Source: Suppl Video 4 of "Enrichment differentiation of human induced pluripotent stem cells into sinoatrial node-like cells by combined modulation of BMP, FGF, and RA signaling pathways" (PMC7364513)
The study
The authors differentiate human induced pluripotent stem cells (hiPSC) towards cardiomyocytes with the GiWi protocol (a GSK3 inhibitor, CHIR99021, then a Wnt inhibitor, IWP2). They test whether changing BMP, FGF and retinoic acid (RA) signalling at the cardiac mesoderm stage affects which cardiomyocyte subtype forms, with sinoatrial node (pacemaker)-like cells as the subtype of interest.

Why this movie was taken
It shows a culture from the BPM group, meaning GiWi plus BMP4 (BMP activator), PD (FGF inhibitor) and BMS (RA inhibitor), added between days 5 and 7. The chosen single-compound doses were 1.25 ng/ml, 960 nM and 1 µM. Suppl Video 3 is the matching GiWi-only control. This is a single-panel, transmitted-light view of living cells in a round microscope field with a dark surround. No fluorescent marker is described, so the pink and greenish tints should not be read as reporters. Culture day, magnification, scale and frame interval are not stated. The file has 732 frames; no clock is printed.

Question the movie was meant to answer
Do the cells in this culture contract spontaneously, and if so, where in the field and at what rate and rhythm?

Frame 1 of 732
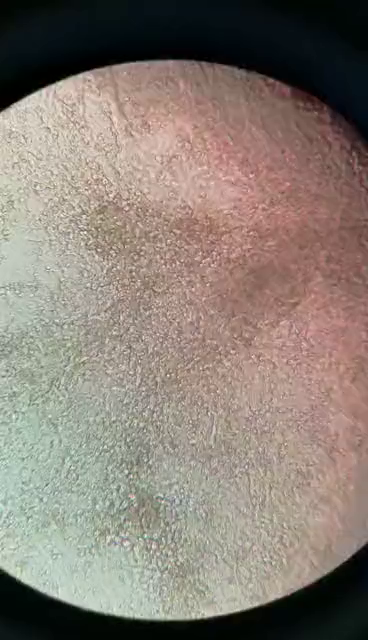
The culture is a confluent sheet of cells derived from human iPSCs, steered to mesoderm by activating Wnt and then towards heart by blocking it. Between days 5 and 7, these cells also received BMP4 with FGF and retinoic acid inhibitors, a combination meant to bias cardiac mesoderm towards sinoatrial node-like cells.

In pacemaker cells generally, the HCN "funny" current and rhythmic calcium release from the sarcoplasmic reticulum depolarise the membrane until L-type calcium channels open and the cell fires. Calcium then drives sarcomere shortening, and gap junctions pass the excitation on, so one fast-firing group can pace a whole sheet. Immature iPSC-cardiomyocytes of other subtypes also beat spontaneously, so contraction alone would not identify nodal cells.

Here the cells are densely packed, granular and refractile through the middle of the field, with darker patches where they probably pile into thicker layers. Towards one margin they thin into a smoother area with elongated, streaming outlines, perhaps stromal-like cells or stretched sheet. Without a marker, neither identity can be assigned. Such continuity would allow electrical and mechanical coupling, but a single frame cannot show beating; the test is whether cells shorten and return repeatedly, together or in separate patches.

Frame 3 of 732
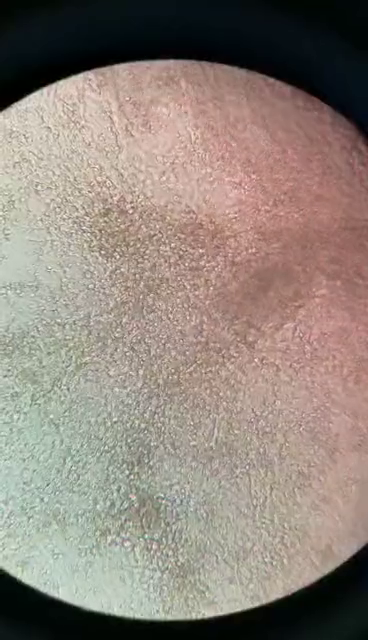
The sheet deforms locally here, and the movement is real. Across the thick central cells, from the smaller dark patch to the larger one, the cells shift together away from the outer margin and deeper into the sheet, by roughly a refractile cell's width. Cells across the opposite half of the culture keep their places, so this is not the whole dish moving. The softened detail and changing tint nearer the rim belong to the recording and carry no such direction.

One step cannot say which half of a twitch this is. If cardiomyocytes were shortening, calcium on their sarcomeres would be pulling neighbours through cell adhesions. If they were relaxing, calcium would be returning to the sarcoplasmic reticulum and stretched tissue would be recoiling. Passive cells would be dragged along in either case, so the moving area may be larger than the area generating force. Rate and rhythm are still unknown: a beat requires these cells to go back and then move again.

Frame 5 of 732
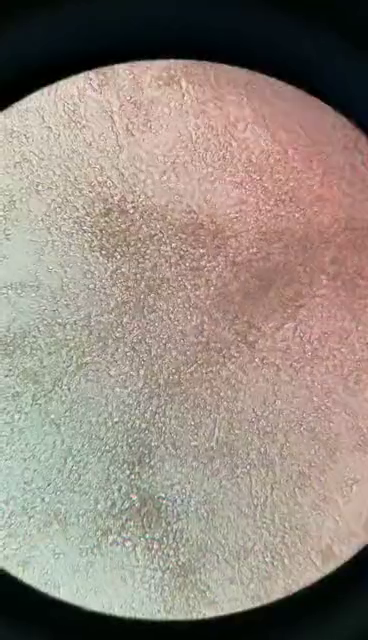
The sheet holds still over this interval. Thick central cells keep the positions they reached after the last shift, and refractile cells along the border with the thinner margin keep their spacing while their outlines sharpen in place. The sharpening is recovered focus or video detail, not movement.

A step followed by a pause is what a twitching layer should show if the step was relaxation: cells at rest length, calcium low, sarcomeres disengaged. In pacemaker-like cardiomyocytes generally, the membrane would be depolarising slowly during this time with nothing visible outside. A contraction held at its peak would also look still, so the order is not yet settled.

The margin is also less smooth than I described: granular, closely packed cells extend further into it, with sparser, elongated outlines only beyond them. Whether those cells are coupled to the moving ones cannot be seen while nothing moves.

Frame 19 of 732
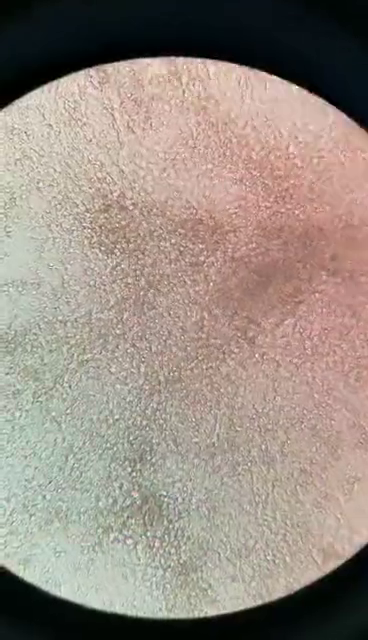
The culture is beating. Between frames 5 and 19 the thick central cells jump towards the outer margin and the smaller patch's flank, return, and jump again, with peaks near frames 9 and 17; by frame 19 they are most of the way back. Each excursion is about a cell's width, while the opposite half of the sheet stays put. The slow drift of the whole field with its circular edge is separate and does not reverse with the beats.

The cells spend less of each cycle displaced towards the margin than at rest, so that brief excursion is probably the contraction: calcium released onto sarcomeres shortens some cells, and their neighbours are pulled along. The shift at frame 3 then fits the relaxing end of an earlier beat.

Two beats about eight frames apart suggest a rhythm, though each is caught in only four or so distinct images. Seconds cannot be given without the recording rate. Spontaneous contraction shows functional cardiomyocytes, but not which subtype.

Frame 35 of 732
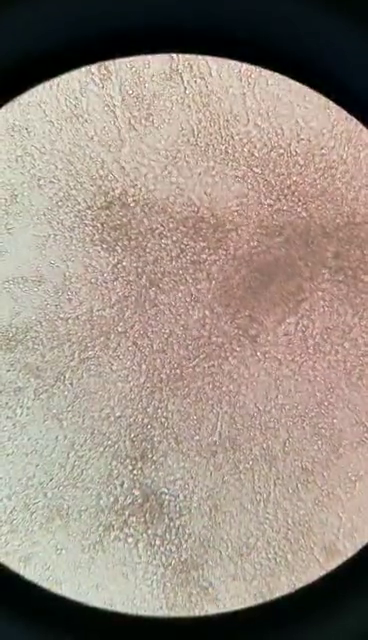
The sheet keeps beating, with two more contractions near frames 25 and 33, and frame 35 catches the relaxation of the second. The spacing is again about eight frames, so four successive beats have come at a steady interval.

The same cells move the same way each time. The smaller thick patch, the dense cells beside it and the larger patch all travel towards the outer margin and then return together. Moving as one suggests that excitation reaches them nearly together, probably through gap junctions, or that a few active cells drag a mechanically continuous layer. The movement alone does not separate these.

Returning video detail shows granular cells close to the rim, and the aligned, elongated outlines persist. Those strands barely move with the beats, so they may be firmly anchored, non-contractile cells at the edge of the beating region. I dismissed their alignment too strongly at frame 19 of the recording; whether it reflects tension or elongated cells remains open.

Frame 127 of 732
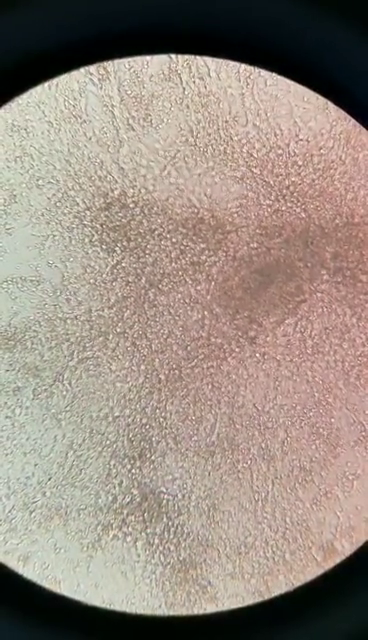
The sheet beats steadily through this interval, with eleven contractions between frames 35 and 127, about one every eight frames, ending at rest. None is skipped and their size hardly varies.

The beating region is now clear. Movement is greatest in the dense cells between the two thick patches, about 1% of the field's diameter, and smaller in the patches themselves. It fades to almost nothing across the opposite half of the culture, including the dense strip there. A thick area is therefore not automatically a beating one: that strip may hold quiescent or non-cardiac cells, or cardiomyocytes outside the reach of the pacemaker.

The smooth, apparently cell-poor area along one side also stays nearly still. Few coupled cells there, or flat cells gripping the plastic, would both stop the pull from spreading. Since force dies away with distance through passive tissue, the edge of movement need not be the edge of excitation.

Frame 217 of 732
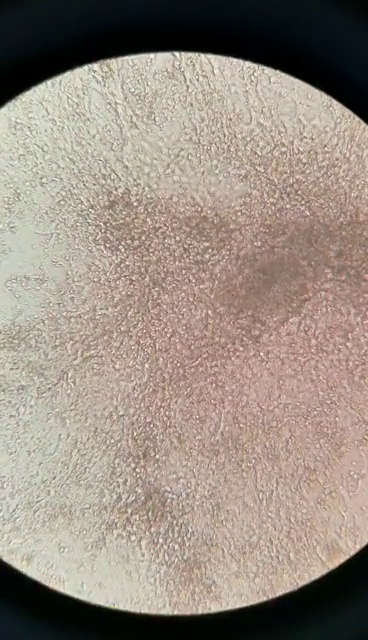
The cardiomyocytes go on contracting at the same pace, with eleven beats between frames 127 and 217 and the layer at rest at the end. Beat interval and size barely change, and large beats do not alternate with small ones.

That steadiness says something about calcium. Each beat needs calcium released from stores and then cleared before the next; in heart cells generally, a rate too high for this clearance often produces alternating strong and weak beats. None appears, so calcium handling probably keeps pace here, although no calcium is measured.

The pull is strong enough to carry the thick sheet about a cell's width. Native sinoatrial cells generally have sparse myofibrils, so the force probably comes largely from more contractile cardiomyocytes, whether or not nodal-like cells set the pace. Near the outer margin, the hooked cell and aligned strands move very little, marking the edge of the strong motion. The fluctuating tint is a camera effect and does not follow the beats.

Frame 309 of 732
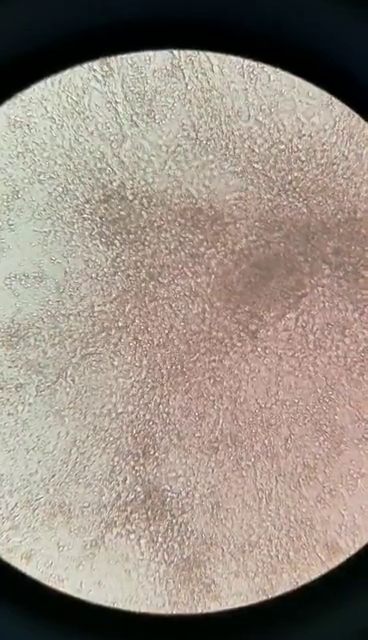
The sheet beats twelve times between frames 217 and 309, and this time the last image falls at the height of a contraction, with the dense cells drawn towards the outer margin.

The pattern of deformation shows where shortening wins. Cells along the outer flank of the smaller patch, and in the pale layer beside it, crowd together as each beat peaks, while the dense sheet behind them is carried along and slightly stretched on its far side. The simplest reading is that cells at that flank contract most strongly and pull the sheet towards themselves. A second reading is that the flank is soft and is squeezed by stronger tissue behind it, but then that tissue should shorten rather than stretch.

The larger patch moves with the rest, a little over half as far as the dense cells between the patches. It may be contracting against the same pull or simply being towed. A sheet held by its edges can have every cell active and still show net shortening in only one place.

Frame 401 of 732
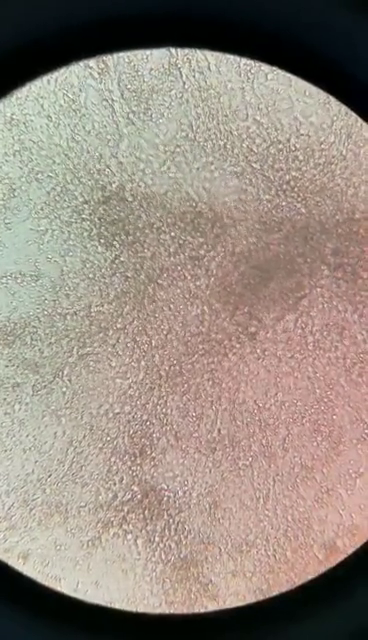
The cardiomyocytes contract eleven more times between frames 309 and 401, and frame 401 catches them relaxing. The border of the smaller patch takes part: its refractile cells are carried towards the aligned strands and back by nearly a cell's width on every beat, closing and reopening the space between them.

The strands hardly shift. If anything they move slightly the other way, towards the patch. Two sides approaching each other is what shortening in the layer between them would produce, which supports active cells at this flank, though the strand movement is close to the limit of what can be followed.

The strands may therefore act as an anchor, with the beating sheet pulling against them many times over. Stromal cells attached firmly to the dish could do this, and repeated pulling could help keep them aligned, but both are guesses. The tint change late in the interval crosses cells and gaps alike and does not follow the beats.

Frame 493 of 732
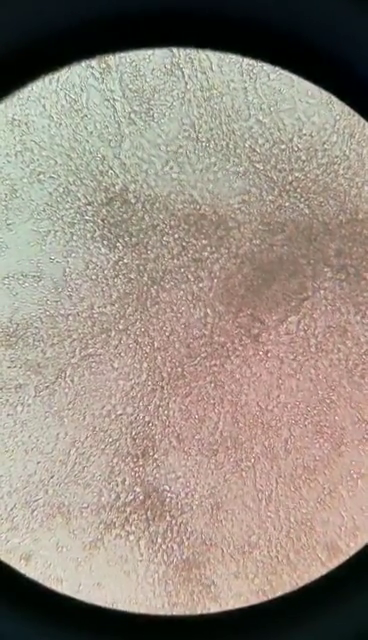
The sheet beats eleven times between frames 401 and 493, still about once every eight frames, and ends at rest.

Timing across the beating region is nearly simultaneous. The smaller patch, the dense cells between the patches and the larger patch peak together to within a few per cent of a cycle, and no travelling wave can be seen. Well-coupled cardiomyocytes pass excitation on through gap junctions quickly enough that, in a field this small, the delay may be shorter than the gap between images. Mechanical towing would also look simultaneous, so the origin of the beat cannot be located from motion.

A single steady rhythm argues against several independent pacemaker groups competing inside this region, as separate groups would probably drift in and out of step. Near the rim, cell detail washes out under a band of tint and returns with the cells in the same places, so the layer has not detached.

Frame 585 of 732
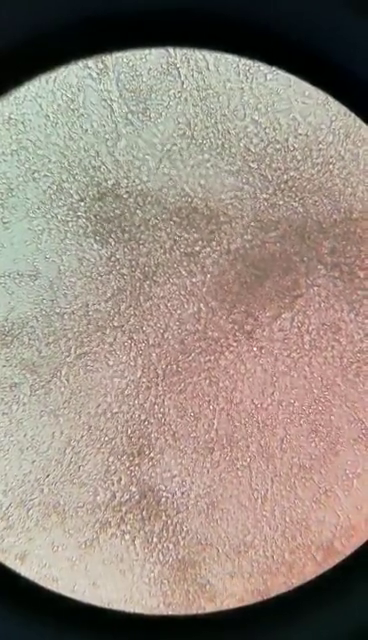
The sheet contracts twelve times between frames 493 and 585, with the last beat at its peak in frame 585. The refractile cells on the smaller patch's outer flank show this most clearly: they gather more tightly and look brighter at the peaks, then return to their looser texture between them. Crowding brings their bright edges together and may lift the layer slightly, so the change in texture is a mechanical sign of the beat.

The slender strands nearer the margin stay almost still throughout, which again puts the sharp change in movement between patch and strands. Within that short distance the tissue goes from moving about a cell's width to hardly moving, so cells there are compressed and released on every beat.

The larger patch's broader, more distinct outline comes mainly from tint and recovered detail, although the patch does shift with each beat. Rhythm and force have not declined: the beats are at least as large as early in the recording.

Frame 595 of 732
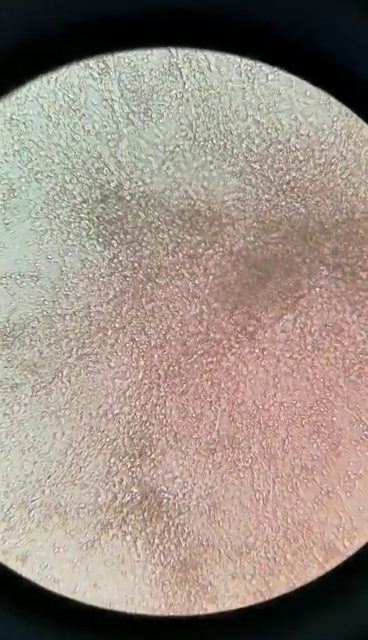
The sheet relaxes and then contracts again. From the peak at frame 585 the thick patch beside the strands and the paler cell layer on its flank slide back into the sheet, reaching rest by frame 589. They stay there only briefly before the next contraction peaks near frame 593, and at frame 595 the cells are still drawn towards the margin. Individual ringed cells in the pale layer can be followed through the step, while the strands near the margin and the field edge stay put.

The timing within one beat is informative. The cells are well displaced for only about two-fifths of each cycle and at or near rest for the remainder, with a quick pull, a short peak and a quick return. The return slightly overshoots the rest position, as stretched tissue released by its sarcomeres would do. That fits an ordinary twitch ended by calcium uptake into the sarcoplasmic reticulum.

Four images per beat are too few to compare contraction and relaxation speeds reliably.

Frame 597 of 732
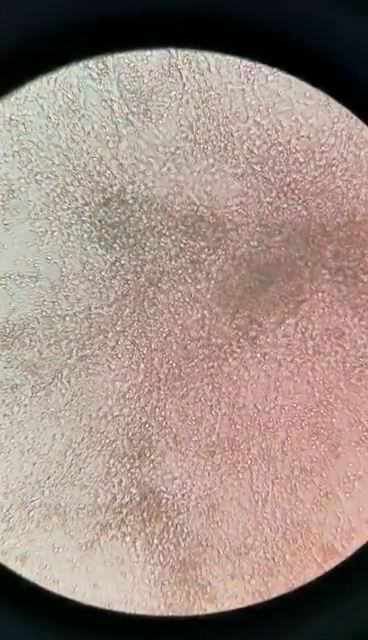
The sheet relaxes over this very short interval. The thick patch and the dense cells beside it drop back from their drawn-in position at frame 595 to rest at frame 597, a shift of about a cell's width away from the outer margin. The hooked cell, the straight slender cells beside it and the strands barely move.

The speed of the return fits sarcomeres releasing as calcium is pumped back into the sarcoplasmic reticulum, with stretched adhesions and matrix restoring the cells' places. Slow shape change or migration could not do this between two neighbouring images.

The pale layer on the patch's flank looks rearranged at the same moment, as expected where cells that were crowded together spread apart again. A sharp swing in tint accompanies it and crosses cells and gaps alike, which blurs this layer; the direction of movement in the clearer cells next to it does not depend on that swing. Pacemaker currents would now be depolarising the membrane towards the next beat, but that is unseen.

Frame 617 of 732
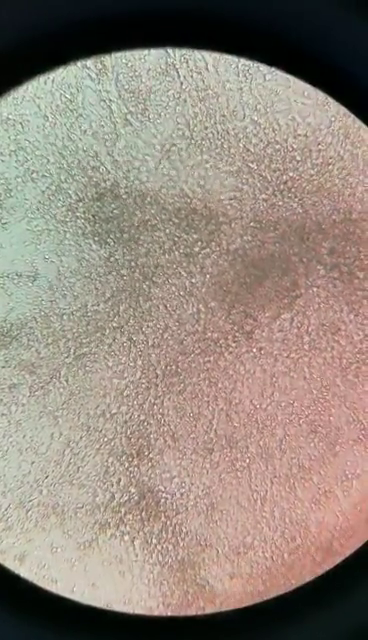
The sheet contracts three times, with peaks near frames 601, 609 and 617, so the last image shows it drawn in. The two thick patches and the band of dense cells joining them all travel towards the outer margin on each beat, the band farthest.

Shared movement along this band fits one coupled piece of tissue, in which a pacemaker anywhere along it could recruit the whole. It would also be expected if one end pulled and the rest followed. Because the two patches move in the same direction rather than towards each other, the band is not simply shortening between them; the net pull is towards the smaller patch's outer flank.

The ringed cell in the paler layer moves with its neighbours rather than lying free. The larger patch ends with a smoother, rounder look, but this arises as tint and fine detail change, and its shift in position is better evidence of the beat than its outline. Attachment to the plastic probably limits how far all these cells can shorten.

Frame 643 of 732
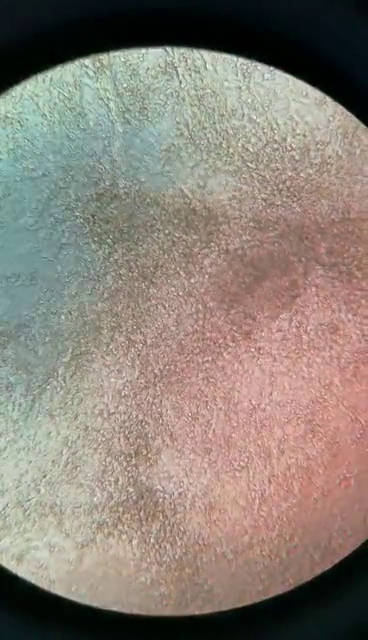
The sheet contracts three more times, near frames 625, 633 and 641, and frame 643 catches it still drawn towards the margin, just past the peak. Refractile cells between the patches and the outer margin are squeezed and released on each beat, while the bright cell cluster beside the lower dense strip stays put with the rest of that quiet half.

The larger patch has lost the smooth, rounded look of frame 617 and is mottled again, yet it is displaced by the contraction in both images. Its outline therefore does not report the phase of the beat, and the rounding was a recording effect.

Towards the end of the interval cell detail fades along the rim and on the opposite side of the sheet as the tint deepens. This crosses cells and gaps alike, and the beats keep their pace through it, so it does not mark detachment, a change in medium or any disturbance the cells respond to.

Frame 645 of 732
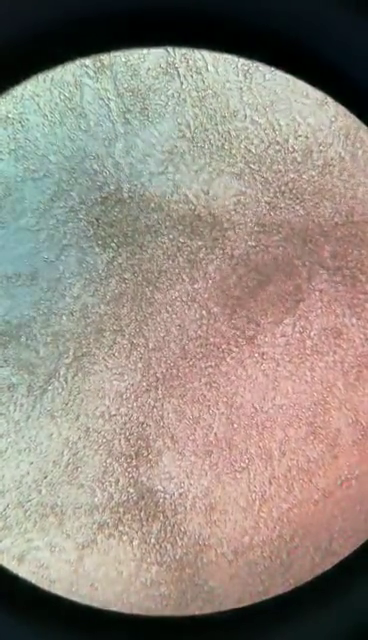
The sheet relaxes here. Cells on the smaller patch's border, including a short, slender bright one, step together away from the aligned strands and back towards the denser sheet, and the dense cells further in do the same by about a cell's width. At frame 643 they were still drawn in from the last contraction, so this step is the return: sarcomeres releasing and stretched neighbours recoiling, and not the shortening phase. The field edge and the opposite half of the culture stay put, so the dish is not drifting.

As the patch withdraws, the pale layer between it and the strands has room to spread again. Granular cells also become visible across this layer, too fast for growth or migration. Part of that is refreshed video detail, so the cell-poor area I described at frame 127 was at least partly hidden cells. A continuous layer there would give the contracting flank something to pull on.

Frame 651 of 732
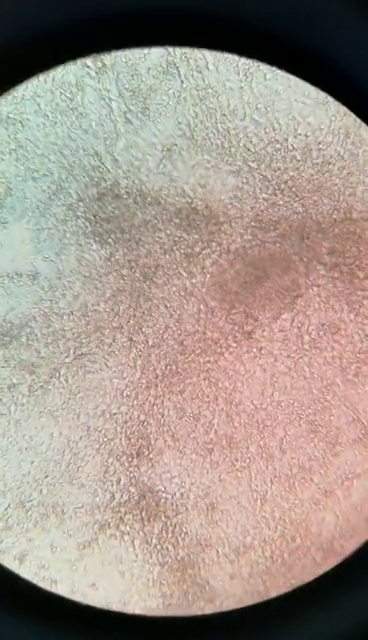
The sheet contracts again. From rest around frames 645 to 647 the smaller patch, the dense cells beside it and the larger patch are pulled towards the outer margin, reaching full displacement by frame 649 and still holding it at frame 651. The slender cells near the rim and the clump there hold their places, and the opposite half of the sheet is not recruited.

The pull covers its full distance within one or two images, and the peak lasts about as long. Such a quick, shared onset is typical of electrically triggered shortening, in which an action potential opens calcium channels nearly together across coupled cells; slow actomyosin tension would build far more gradually.

Granular outlines emerge along the rim where the layer had looked smooth, while cells already visible there stay put. Neither spreading nor contraction would fill in such detail in place so quickly, so these cells were almost certainly there all along. The layer is probably more continuous than it appeared, though not necessarily excitable.

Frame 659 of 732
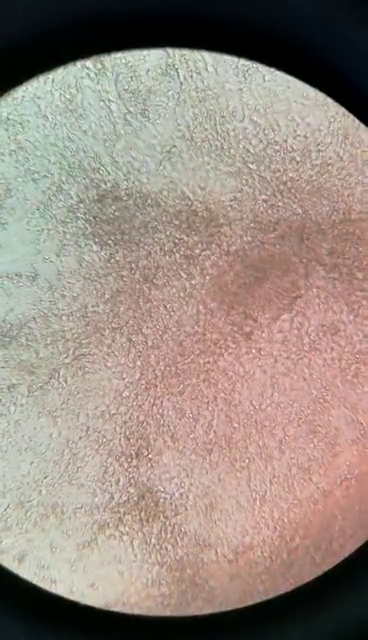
The sheet completes a full cycle in this interval. The drawn-in cells of frame 651 fall back to rest by frame 653, pause, and contract again by frames 657 to 659, the new beat arriving on the usual spacing of about eight frames. Cells on the borders of both thick patches move out and back together.

The beat comes on time with each cell layer returning to the same place first. Complete relaxation between beats suggests that calcium is cleared and the sarcomeres disengage before the next trigger, and that the layer is elastic rather than creeping under repeated load.

Near the rim the slender cells and small clump keep their spacing, being beyond the main pull. Along that outer rim, the granular cells that emerged at frame 651 fade again as the tint deepens, while the clump stays in place. Detachment or spreading would not come and go this way, so the cells persist and are intermittently hidden by the recording.

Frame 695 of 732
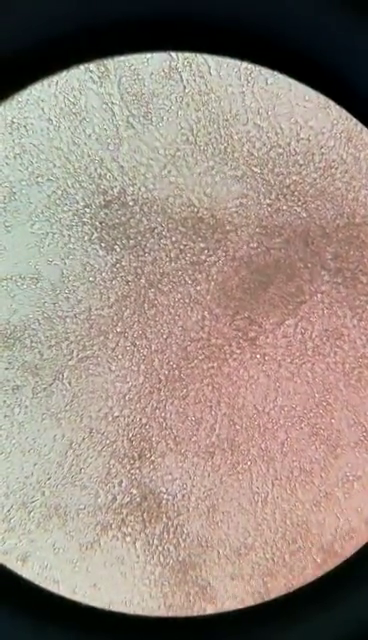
The sheet beats four more times between frames 659 and 695, near frames 666, 675, 683 and 691, and is at rest at the end. The smaller patch again moves towards the strands and back on each beat, in addition to a slow drift shared with the field edge.

Between the patch and the strands, granular cells and a small ringed cell emerge in place and persist. Migration or division could not fill the layer so quickly, so these cells were already present. This is the layer most strongly compressed during contractions, and finding it populated makes active shortening there more plausible than a passive gap.

The patch also resolves into many small, rounded, refractile cells. In differentiating cultures generally, such cells can be loosely attached or dying cells lying over the adherent layer. Here the refractile texture travels with the beats, so most are either part of the contracting tissue or stuck firmly enough to ride on it. Their viability cannot be judged without a marker.

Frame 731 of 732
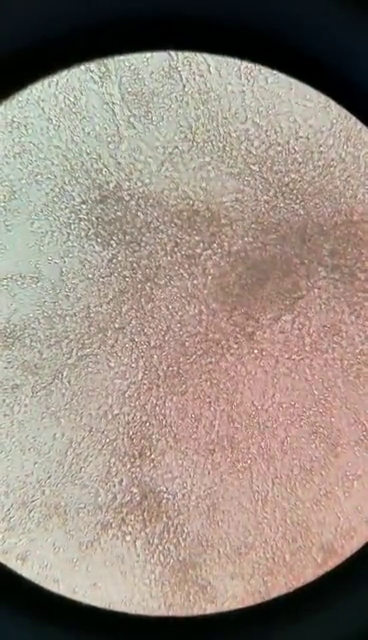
The culture is still beating as the recording ends. Five contractions come between frames 695 and 731, near frames 699, 707, 715, 723 and 731, so the last image shows the sheet at the height of a beat, with both thick patches drawn towards the outer margin. The opposite half remains still.

The larger patch looks rounder and more sharply bounded here, but the same look has come and gone without following the beats, so its change in position is the reliable sign of contraction.

Over the whole recording the cells have contracted about 90 times, one beat every 8.1 frames, with no pause, no alternation and only a trace of quickening. Such regularity points to a single dominant pacemaker, or one stable circuit of excitation, driving a coupled region. It does not show that the driver is nodal: atrial-like human stem-cell cardiomyocytes also beat faster than ventricular-like ones (PMC7780813). Subtype needs action potentials and nodal markers.

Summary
This hiPSC-derived culture was steered through cardiac mesoderm, with BMP activated and FGF and retinoic acid signalling inhibited to test for nodal-like fate. It contains functional cardiomyocytes that beat spontaneously from the first frame to the last. The two thick patches and the dense cells between them are pulled together towards the outer margin by up to about a cell's width, a little over 1% of the field's diameter, and return, about 90 times. Each excursion fills roughly two-fifths of the cycle, followed by a longer rest. Calcium-driven sarcomere shortening is the expected cause, though no calcium or voltage is recorded.

The tissue layout otherwise persists. The opposite half of the sheet, with its own dense strip, and the smooth area along one side stay nearly still, and the strands near the margin hardly move. The field edge does not oscillate with the beats, so stage vibration is excluded. Changes of tint, cell detail and the larger patch's outline come from the recording and do not follow the beats.

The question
Yes, the cells contract spontaneously. Where: in the thick half of the sheet, most strongly between the patches, with the tissue crowding together along the smaller patch's outer flank. Examples are the peaks at frames 309, 585, 617 and 731 against rest at frames 127, 217, 589 and 695. Rate: one beat every 8.1 frames. Rhythm: highly regular, without pauses or alternating strength; intervals vary by no more than about 3%, which is near the limit of timing from four images per beat.

Beats per second cannot be fixed, because no frame interval is given. At 30 file frames per second it would be about 3.7 per second; at 60, about 7.4, which would leave less time per beat than the action potential of about a quarter of a second measured in spontaneously beating human atrial-like stem-cell cardiomyocytes (PMC7780813). Playback speed therefore needs checking.

The GiWi-only control movie shows weaker, less regular twitches, about 27 in a similar number of frames, 22 to 36 frames apart. If both were recorded at the same rate, the treated culture beats about 3.4 times faster. That fits the intended shift towards pacemaker-like behaviour, but it is one field of each, and the control's motion is harder to follow. Subtype is not answered: a later comparison reported more atrial-like action potentials with the BPM protocol than with its own nodal protocol (PMC8996538), and atrial-like cells also beat fast.

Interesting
1. Shortening is concentrated at the smaller patch's outer flank, while the sheet behind is carried along and slightly stretched (compare frames 585 and 589). Stronger cells there, or a softer layer being squeezed, could explain it. I am confident of the pattern, not of its cause. Troponin T staining and traction force mapping would separate them.

2. The two patches and the band joining them move nearly simultaneously, within a few per cent of a cycle, with no visible wave (frames 585 to 597). Fast electrical coupling or mechanical towing would both do this. I am confident of the synchrony at this sampling. Fast voltage mapping, with connexin staining, would locate the pacemaker or reveal a re-entrant circuit; blocking HCN channels would test a funny-current contribution to the rate.

3. A dense strip in the opposite half does not beat (frames 127, 643, 731), so thickness does not predict contraction. It may hold non-cardiac cells, or cardiomyocytes cut off from the pacemaker. I am sure of its stillness, not its identity. Troponin T and vimentin staining, and local electrical stimulation, would tell these apart.

